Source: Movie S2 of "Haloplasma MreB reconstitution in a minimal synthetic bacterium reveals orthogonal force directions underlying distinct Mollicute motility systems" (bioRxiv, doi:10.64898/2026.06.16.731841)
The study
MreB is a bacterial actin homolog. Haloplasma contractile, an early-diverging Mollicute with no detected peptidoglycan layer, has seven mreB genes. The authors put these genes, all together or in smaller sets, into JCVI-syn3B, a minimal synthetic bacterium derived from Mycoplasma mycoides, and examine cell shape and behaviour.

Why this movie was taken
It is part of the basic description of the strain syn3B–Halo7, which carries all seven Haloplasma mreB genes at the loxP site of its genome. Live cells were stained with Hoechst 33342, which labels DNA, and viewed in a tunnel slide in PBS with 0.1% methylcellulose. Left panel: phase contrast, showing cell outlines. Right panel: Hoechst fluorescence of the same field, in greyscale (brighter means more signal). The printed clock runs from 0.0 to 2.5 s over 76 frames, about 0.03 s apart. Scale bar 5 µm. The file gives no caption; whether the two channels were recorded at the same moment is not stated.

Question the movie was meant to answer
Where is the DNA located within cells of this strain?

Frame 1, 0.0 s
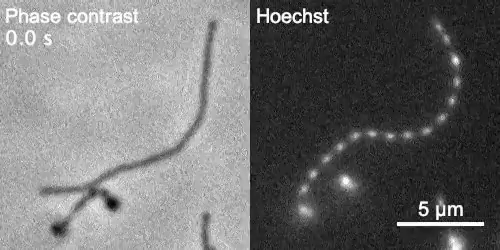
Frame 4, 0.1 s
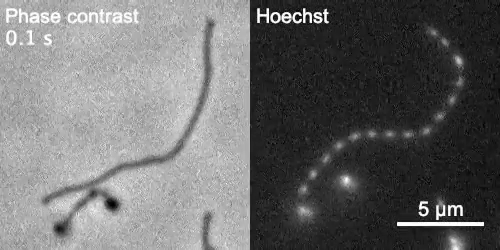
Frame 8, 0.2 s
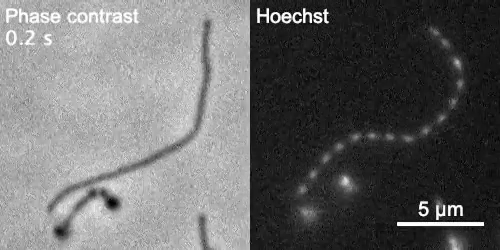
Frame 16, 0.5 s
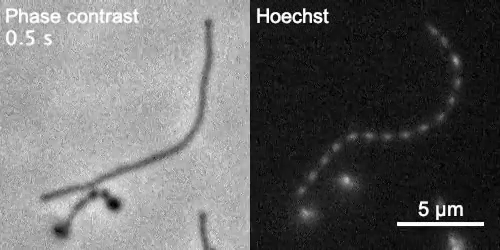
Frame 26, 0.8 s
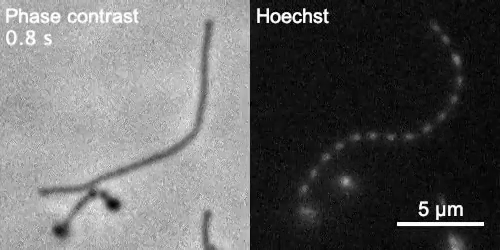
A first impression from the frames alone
About fifteen nucleoids in a nearly regular single file, with no visible divisions between them. Frames show about fifteen foci roughly 1.1 µm apart, keeping their order while the filament bends. A minimal bacterium with a reduced division and segregation gene set that still spaces this many nucleoids needs an explanation. Inference: candidates are a chain of unseparated cells, entropic or membrane-linked segregation in a narrow tube, or MreB filaments helping to place chromosomes. Small neighbour-to-neighbour variation would argue for active or compartment-based spacing over random placement.

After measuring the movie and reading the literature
Evenly spaced DNA clumps along a minimal-cell filament
In one long filament of a minimal bacterium, fifteen clumps of DNA sit about 1.1 micrometres apart, far more evenly than random placement would give; the paper already reports such regular spacing, and what sets it is untested.

What is not tested comes first. Nothing here shows septa or membranes, stains a control strain or follows a replication cycle, so the cause of the spacing stays inferred.

What is seen is firm. One filament of a minimal bacterium carrying seven Haloplasma mreB genes holds fifteen DNA foci in single file; a sixteenth spot fits neighbouring debris. Centre-to-centre gaps average 1.10 µm with CV 0.12 and each stays constant to about 0.03 µm as the filament bends. None of 20,000 random placements was as even, nor were non-overlapping rods of 0.6-0.7 µm, slightly longer than the visible foci (0.56 µm). Rods of 1.0 µm would be. The repelling unit is thus larger than the bright DNA.

In the paper's field image, two further filaments give 1.06 µm (CV 0.09) and 0.96 µm (CV 0.13); a third is looser at 1.32 µm (CV 0.17). That makes 3 of 4 regular, all of one strain, three of them measured by eye. The two other movies opened have no DNA stain.

Phase shows no constrictions that line up with the foci. A ripple near 1.1 µm exists, but it matches shuffled or reversed gaps as well as the real ones. Dips of 10-20% would stand out; 3-5% would not. Deep constrictions are unlikely, thin septa possible.

The best account is a multinucleoid cell that grows while division is blocked, with nucleoids kept apart by narrow-tube geometry. The nearest independent result is wall-less B. subtilis in channels (PMC7434903). A chain of cells with thin septa is the main rival and would also explain a 1 µm unit. Active placement by MreB has no direct support.

The source paper reports the regular nucleoids and the geometric idea, so the finding is not new. Its interval, 0.52 ± 0.11 µm, is half the period in its own images. Half-maximum dark gaps are 0.55 ± 0.12 µm, so it may describe gaps rather than period, although other thresholds give 0.25-0.39 µm.

One local detail remains: two close foci of about 0.8 units beside one of about 1.65 units with wide gaps, as if a separated pair neighboured an unseparated one. It is one site, and content does not track territory along the rest of the filament. Membrane dye with DNA stain, in several strains and over a replication cycle, would decide.

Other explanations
1. Chain of unseparated cells with thin septa or closed membranes (about 25%). For: one compartment per nucleoid would give an exclusion unit of about 1 µm, larger than the DNA; shallow (3-5%) dips would be missed. Against: smooth outline, no match of ripple to foci, smooth bending in S3. Not excluded.
2. The MreB ribbon actively places or tethers chromosomes (about 10%). For: foci hold position to 0.03 µm. Against: over 2.5 s any confined DNA would; no DNA-MreB link is shown; the authors suggest an indirect role. Untested here.
3. Membrane- or transertion-linked positioning (about 8%). Neither supported nor excluded.
4. Chance or imaging artefact (under 2%). Rejected for the movie filament; similar spacing in other filaments.

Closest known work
Source preprint (read in part): same observation, same open question. Left as new: only the centre-to-centre period, the null test and content per focus.
Nearest independent paper, PMC7434903 (opened): wall-less B. subtilis L-forms resolve DNA masses into regularly spaced nucleoids in 0.8-0.9 µm channels. Same: wall-less, regular file from narrow geometry. Differs: larger genome, external channel rather than internal MreB.
PMC13142093 (opened): model of JCVI-Syn3A, lacking ParABS and Min, segregating by SMC loop extrusion. Differs: simulated two-daughter cells, no filaments.
PMC5061873 (opened): E. coli FtsZ-depleted filaments. Differs: walled, segregation abnormal.
PMC9710875 and PMC9663586 (opened): Spiroplasma MreBs in syn3B, and MreBs with fibril in M. capricolum (filaments up to 80 µm); keyword passages showed no nucleoid staining.
PMC13310577 (opened): labelled MreB5 in syn3B; no nucleoid spacing in passages seen.
PMC4852455 (abstract only): ParA and ParB distribute chromosomes uniformly in Streptomyces hyphae.

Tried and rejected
Beading at nucleoids: a phase ripple near 1.1 µm failed against shuffled, reversed and phase-random controls. Synchronous replication from near-equal content: under a simple asynchronous model a CV of 0.10 or lower arises with P about 0.07 (0.06: P=0.04), and content varies with aperture and a gradient along the filament, so not claimed. Content versus territory: no correlation. A twofold error in the paper's interval: more likely a difference of definition, but threshold-dependent. A sixteenth focus: probably debris.

